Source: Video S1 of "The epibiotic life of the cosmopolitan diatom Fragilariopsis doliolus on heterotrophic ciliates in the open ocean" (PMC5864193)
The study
The authors examine pairings between a chain-forming pennate diatom, Fragilariopsis doliolus, and tintinnids, which are heterotrophic planktonic ciliates living in a test called a lorica. They combine microscopy of plankton samples, DNA sequencing of single isolated pairs and Tara Oceans survey data.

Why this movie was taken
Most of the material was fixed, so live pairs were also filmed. Natural plankton was collected off Ubatuba, Brazil (June–July 2017) with a 20 µm mesh net, diluted in surface seawater, kept at 21–23 °C and observed soon after sampling in a Fluorodish on an inverted microscope (40X objective) with a high-speed camera. No stain or treatment is described; it is a single transmitted-light view. The diatom chain is barrel-shaped; the tintinnid bears membranelles at its oral end. Other objects in the field are not identified. Sequences were taken at 500 or 1000 frames per second and stored at 30; which rate applies here is not stated, and many frames are repeats. Scale bar 50 µm.

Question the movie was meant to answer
How does a live diatom–tintinnid pair behave in seawater, and what does each partner do?

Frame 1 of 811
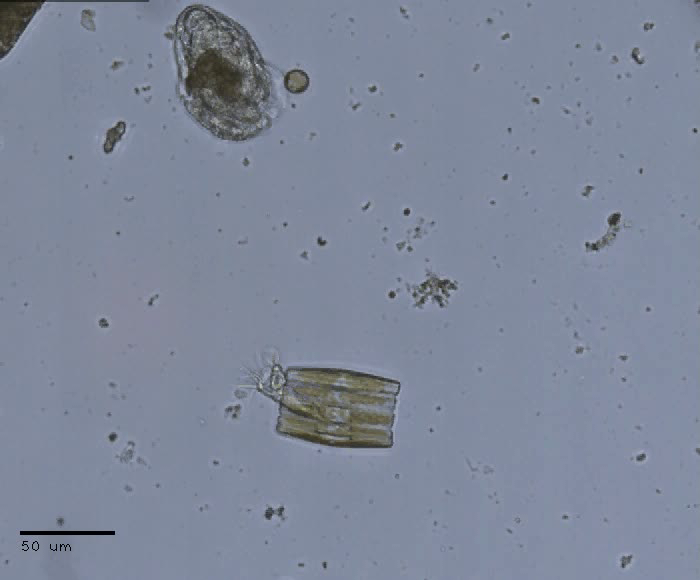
The pair consists of a photosynthetic partner and a motile one. Several *Fragilariopsis doliolus* cells lie side by side, joined along their silica valves into a short barrel about 60 µm long. Their pigmented plastids are spread along each cell, with paler gaps near mid-cell that are probably where the nucleus and central cytoplasm sit. A pennate diatom chain like this has no flagella or cilia, so in open water it would normally drift or sink. The tintinnid is a ciliate whose oral membranelles, compound plates of cilia, in other tintinnids both drive swimming and draw food particles to the mouth. The movie asks whether that ciliary engine moves the whole consortium, and what the diatoms contribute in return.

At this moment the two are physically associated. The tintinnid's oral end projects from one end of the barrel with its membranelles splayed into open water, while a tapering outline, probably its lorica, runs back among the diatom cells. The mouth is therefore unobstructed, and the ciliate looks intact and extended rather than withdrawn. The diatoms also look intact, with well-filled plastids. A single frame cannot show whether the cilia are beating, whether the pair is moving, or whether the partners benefit each other.

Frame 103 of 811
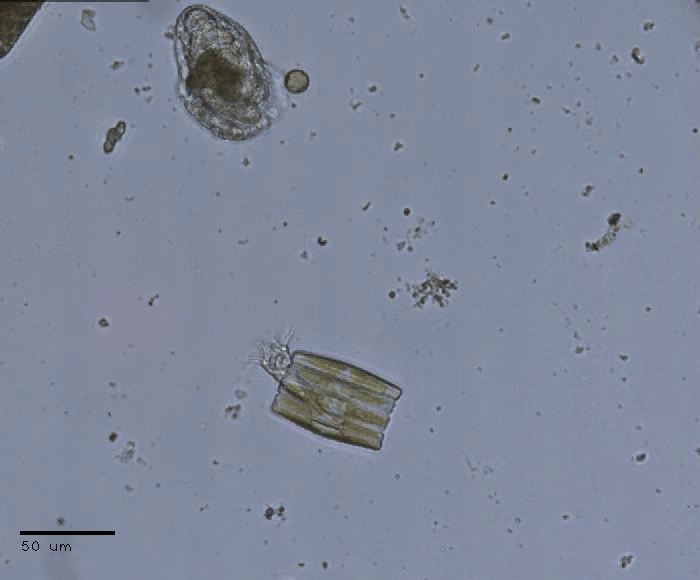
The tintinnid is now turning the whole pair. Its membranelles take up different positions from moment to moment, and the same postures return about every 30 frames, so the cilia are beating. The diatom barrel swings 12–13° with it, the oral end sweeping sideways by roughly 10 µm while the barrel's centre shifts only about 4 µm. Ciliate and chain keep nearly the same relative arrangement, so the attachment passes force to the diatoms, which show no movement of their own.

The turn is not smooth: it quickens and nearly stalls about once per beat, without running backwards. That is expected at this size, where viscosity stops a coasting body almost at once, so the load moves only while the cilia push. The ciliate emerges toward one corner of the barrel, so its thrust probably acts off-centre and produces torque; uneven beating around the mouth could add to it. Surrounding particles hold their places, which argues against stage drift, although those resting on the dish would not reveal a gentle current. So far this is reorientation with little travel, and no food capture is visible.

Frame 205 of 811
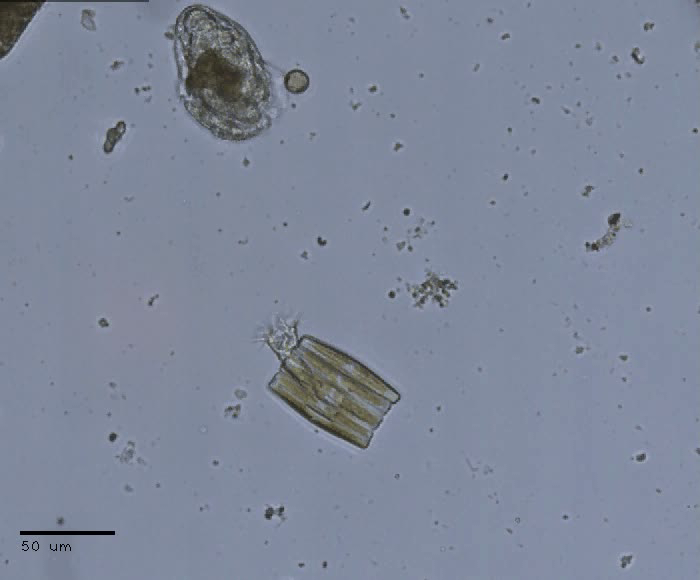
The tintinnid keeps driving the pair round: the barrel turns another 12°, always in the same sense, while its centre moves only about 5 µm. The turning still comes in small pulses, about one per membranelle beat, as the cilia alternately fan outward and stand more upright around the mouth. That fits a rigid load being rotated by repeated strokes whose average force acts off-centre, although thrust cannot be separated here from drag near the dish floor. The ring of cilia must be pushing unevenly within each cycle, because perfectly staggered strokes would give a smooth turn.

The ciliate stays at the same corner, and the outline of its probable lorica holds its place among the diatoms. The barrel neither bends nor slides apart, so the joined valves and the attachment withstand this torque. The diatoms are moved passively, and their plastid pattern and the barrel's width stay much the same, suggesting a turn mainly in the image plane rather than a roll. Nearby particles stay put and none visibly enters the mouth, so a feeding current remains undemonstrated.

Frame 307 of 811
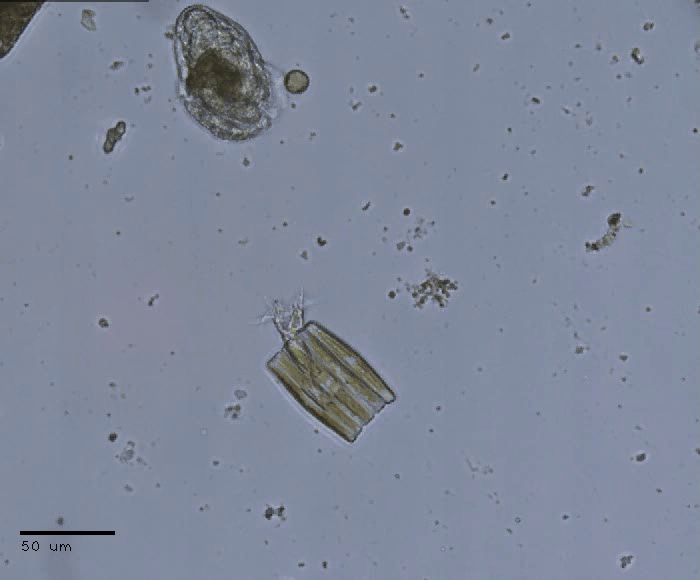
The tintinnid keeps turning the pair, by another 10° or so in the same sense, and that rotation now comes with a little forward travel. The barrel's centre moves about 6 µm, mainly toward the oral side, while the oral end itself moves about 11–12 µm, as far as before. With the mouth leading, the membranelles are apparently pulling the diatoms behind them.

The likely lorica lies obliquely across the barrel, so the ciliate points at an angle to the diatoms' long axis. A pull along the ciliate's own axis would both draw the barrel forward and turn it in the observed direction, which strengthens the idea of off-centre thrust; drag near the dish floor could still contribute. The membranelles alternate between wide and upright postures without a lasting withdrawal, repeating about every 29–30 frames. Each beat therefore turns the load by about 3°, although the unknown recording rate keeps this from becoming a true frequency.

The diatoms remain aligned and passive, towed as one rigid load. No particle visibly moves toward the mouth, so feeding is still undemonstrated.

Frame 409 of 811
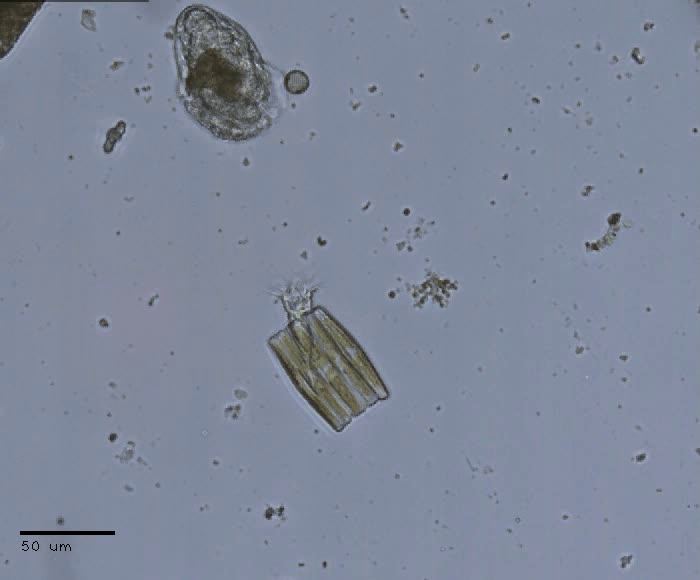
The tintinnid is now towing as well as turning the pair: the barrel rotates about another 10° in the same sense, while its centre advances roughly 7 µm with the mouth leading. The motion still pulses with the beat but never reverses. The mouth itself covers about 11 µm, no more than earlier, so the ciliate is not moving faster; more of its steady progress now carries the whole load along and less swings it about its centre.

The direction of travel is informative. The barrel's centre moves closer to the way the tintinnid points than along the diatoms' own long axis, so the chain moves partly sideways. This supports the oblique-pull explanation. A fixed oblique attachment would tend to produce circling, yet the centre's path has bent only slightly while the barrel turned 45° in all, so pair and path are not yet turning together.

The barrel also begins to roll slightly about its long axis: it looks a little narrower, and the ribbed valve face of the outermost diatom starts to come into view. The membranelles still alternate between raised and spread postures, while lorica and barrel turn together without obvious slippage. The diatoms remain aligned and passive. Nearby particles do not visibly converge on the mouth, leaving feeding unresolved.

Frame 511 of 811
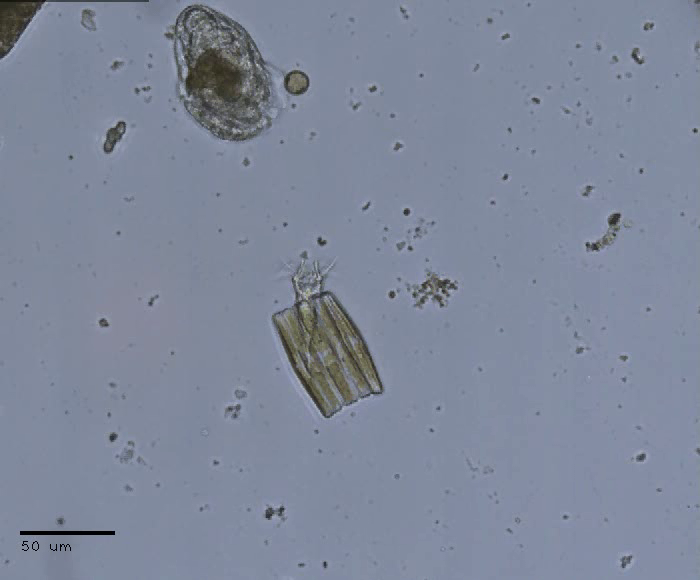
The tintinnid keeps towing its diatom load on a curve: the barrel turns another 10° or so in the same sense, about 55° in total, while its centre advances roughly 8 µm and the mouth about 11–12 µm. The centre moves almost exactly the way the ciliate points, still nearly 30° off the diatoms' long axis. This agrees with an oblique pull whose offset sustains the turn, so the curved path could simply follow from where the ciliate is lodged, without active steering. The slight roll of the barrel continues, showing more of the outermost diatom's valve face.

The membranelles continue to alternate between upright and spread postures as the mouth comes up beside a small particle. That particle is neither drawn in nor pushed aside, so it probably rests on the dish or lies at another depth. A tiny speck about 40 µm to the side of the crown behaves differently: it shifts roughly 2 µm away from the approaching ciliate, which is probably water set moving by the pair. No capture is seen. The diatoms stay joined and passive, and the lorica holds its place among them.

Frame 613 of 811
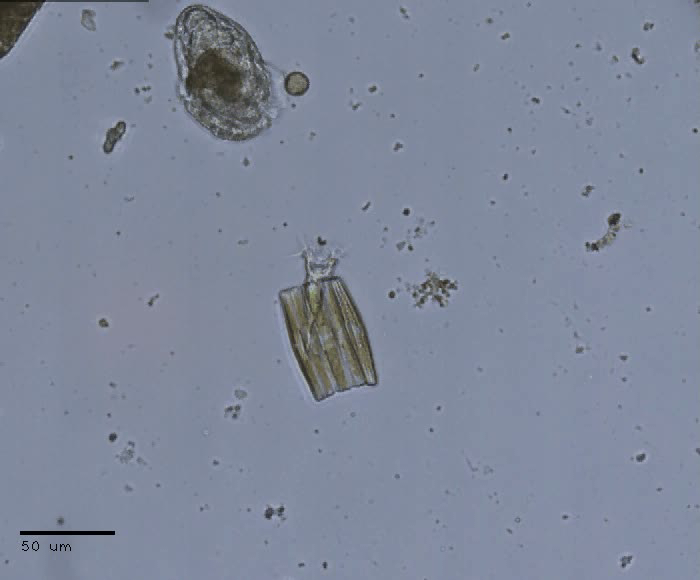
The tintinnid goes on hauling the diatoms along a curve, turning the barrel about 9° further in the same sense (roughly 63° overall) while its centre advances about 8 µm. Travel is still creeping up, and each degree of turn now comes with more travel than early on. The mouth's own progress stays near 11 µm, so this is a change in how the motion is shared between turning and towing rather than a faster engine. The path itself now bends clearly, with a radius of roughly 65 µm, about one barrel length. The chain moves along the ciliate's heading, about 26° off the diatoms' own axis, and that angle has almost stopped changing, so body and path now turn nearly together as an oblique pull predicts.

The membranelles keep fanning out and rising as the mouth reaches the particles ahead. A faint one beside the mouth can be followed through the moving cilia for most of this stretch and loses its outline only at the end, so overlap is likelier than capture; a darker one at the cilia tips stays put. The tiny speck to the side of the crown is moved another 2–3 µm away, faster than before as the ciliate nears, which fits water being displaced around the mouth. Ingestion is not shown. The diatoms remain joined and passive.

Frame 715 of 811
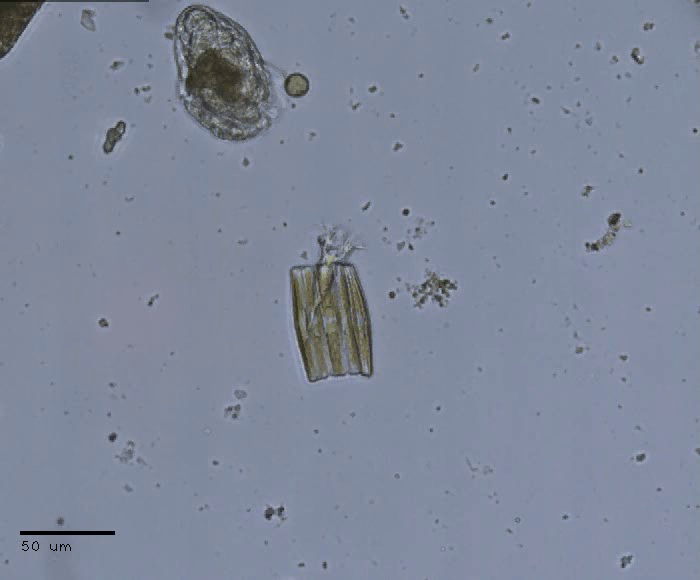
The tintinnid keeps hauling the diatoms round the same curve. The barrel turns about 10° more, roughly 73° overall, while its centre advances about 9 µm, slightly further than before. Travel follows the ciliate's heading, still about 26° off the diatoms' own axis, so the oblique pull still explains the path. The chain stays joined and passive, and the lorica remains lodged among its cells.

The oral end now passes the two nearby particles. A faint one reappears beside the ciliate's neck where it had been all along, so it was overlapped rather than captured. The darker one keeps its place although the membranelles now lie across it, which suggests that it is stuck to the dish or at another depth. The tiny free speck on the other side tells more: it is carried about 4 µm away from the crown, its fastest movement so far, so the beating ciliate probably pushes water outward beside its mouth. Neither stuck particle provides evidence of feeding.

The crown looks lopsided from early in this interval, one side standing upright and the other flaring outward. The asymmetry lasts through several beats, so it is not a beat phase. A tilted view of the oral ring as the pair rolls, or a bend of the flexible oral end, would explain it; propulsion does not falter.

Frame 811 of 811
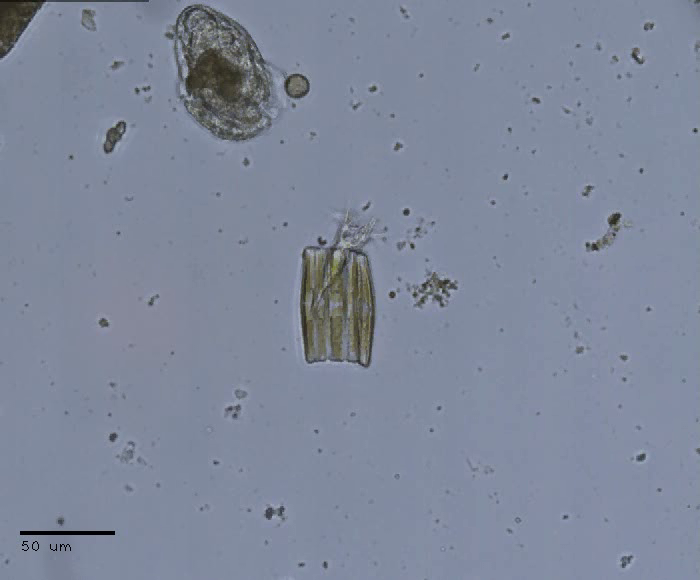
The tintinnid hauls its diatom load along the same curve to the end of the movie. The barrel turns another 8–9°, about 81° overall, and its centre advances about 8–9 µm along the ciliate's oblique heading. Progress still comes in beat-sized pulses, weaker than at the start and now about 27 frames apart, which fits continuous beating through a fixed, off-centre attachment.

The membranelles keep fanning and rising, but the oral ring stays lopsided after it has cleared the darker particle, so neither that particle nor a beat phase caused the asymmetry. The barrel has meanwhile rolled a little: it looks about 3 µm narrower than at the start, and the ribbed valve face of its outermost diatom is in view. A tilted view of the mouth is therefore the likelier reason. The barrel's leading corner passes across the faint particle without visibly pushing it, so both particles probably lie on the dish, slightly below the pair.

Free objects respond. A small sphere by the large ovoid body, ahead of the pair, has slid about 2.5 µm toward it since the start, mostly as it drew near, while the tiny speck beside the crown is pushed further outward. Water drawn in from ahead and driven out to the sides is what a mouth-first puller should produce. Taken together, the ciliate supplies the movement, while the diatoms stay joined, pigmented and passive. No capture or benefit to either partner is shown, and the uncertain recording rate prevents a real swimming speed from being given.

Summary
The tintinnid is the motor of this pair and the diatom chain is its load. Its membranelles beat throughout, repeating about every 27–31 stored frames (about 28 beats in the movie), and pull mouth-first from one end of the barrel. Each beat nudges the whole barrel forward and round by about 3°. Its probable lorica lies lodged among the diatoms at roughly 25–30° to their long axis, so the pull both tows and turns them.

From frame 1 to about 205 the pair mainly rotated, by about 25°, with little travel. From 205 to 409 it turned another 20° and moved about 13 µm. From 409 to 811 it turned a further 36° along a clear curve, and travel rose to about 17 µm over the last 200 frames. The mouth covered about 10–12 µm per hundred frames throughout, so motion shifted from swinging the load to towing it. The barrel also rolled slightly from about frame 300 onward. In total it turned about 81°, in one sense, and ended about 55 µm from its start. The diatoms stayed joined, pigmented and passive. Times are given as frames because the recording rate and repeated frames leave real elapsed time unknown, probably no more than 1–2 seconds.

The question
The movie answers the question partly. The live pair swims as one rigid unit: the ciliate propels and turns it, and the diatoms ride along. Frames 1, 205, 409, 613 and 811 show this best, because the barrel turns and advances with the ciliate in nearly the same position while most particles stay put, which argues against stage drift or a general current.

The diatoms' role is shown only as passive cargo. Nothing here demonstrates feeding, protection, nutrient exchange or benefit to either partner. Particles met around frames 511–811 were not visibly eaten. In other tintinnids the same membranelles serve both swimming and feeding (PMC7384128), so swimming alone does not show what the ciliate gains. One pair, with no solitary partner for comparison, cannot show how typical this behaviour is.

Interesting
1. The oblique attachment probably makes the pair circle, at least late on. After about frame 500 the path bends with a radius of about 60–65 µm and keeps a nearly constant angle to the barrel. Earlier the barrel turned while its centre moved almost straight, so a fixed oblique pull is not the whole story; the roll, contact with the dish or steering by the ciliate could contribute. In another live pair filmed in the same study the turning direction reverses several times, once after touching a dinoflagellate's horn, so attachment alone does not fix the turn. Three-dimensional tracking of many pairs in deep chambers would test this.

2. The load moves in beat-sized pulses. The turn nearly stalls within each early beat and is smoother later, so the membranelles do not push evenly round the cycle. The rhythm is well measured; its cause, such as unevenly timed strokes or the load tilting against the dish, is a guess. Time-stamped recordings of paired and solitary tintinnids would show whether the load changes the beat.

3. The pair probably sets up a current although most debris does not respond. A sphere ahead slides about 2.5 µm toward the pair, and a tiny speck beside the crown is driven roughly 10 µm outward, both faster as the ciliate nears, while debris that is probably stuck stays still. This matches a mouth-first puller, but with so few tracers the flow is only suggested; settling, or a speck swimming by itself, could mimic it. Whether towing reduces feeding is open. Suspended tracer beads and fluorescent prey, offered to paired and solitary tintinnids, would measure flow and ingestion.

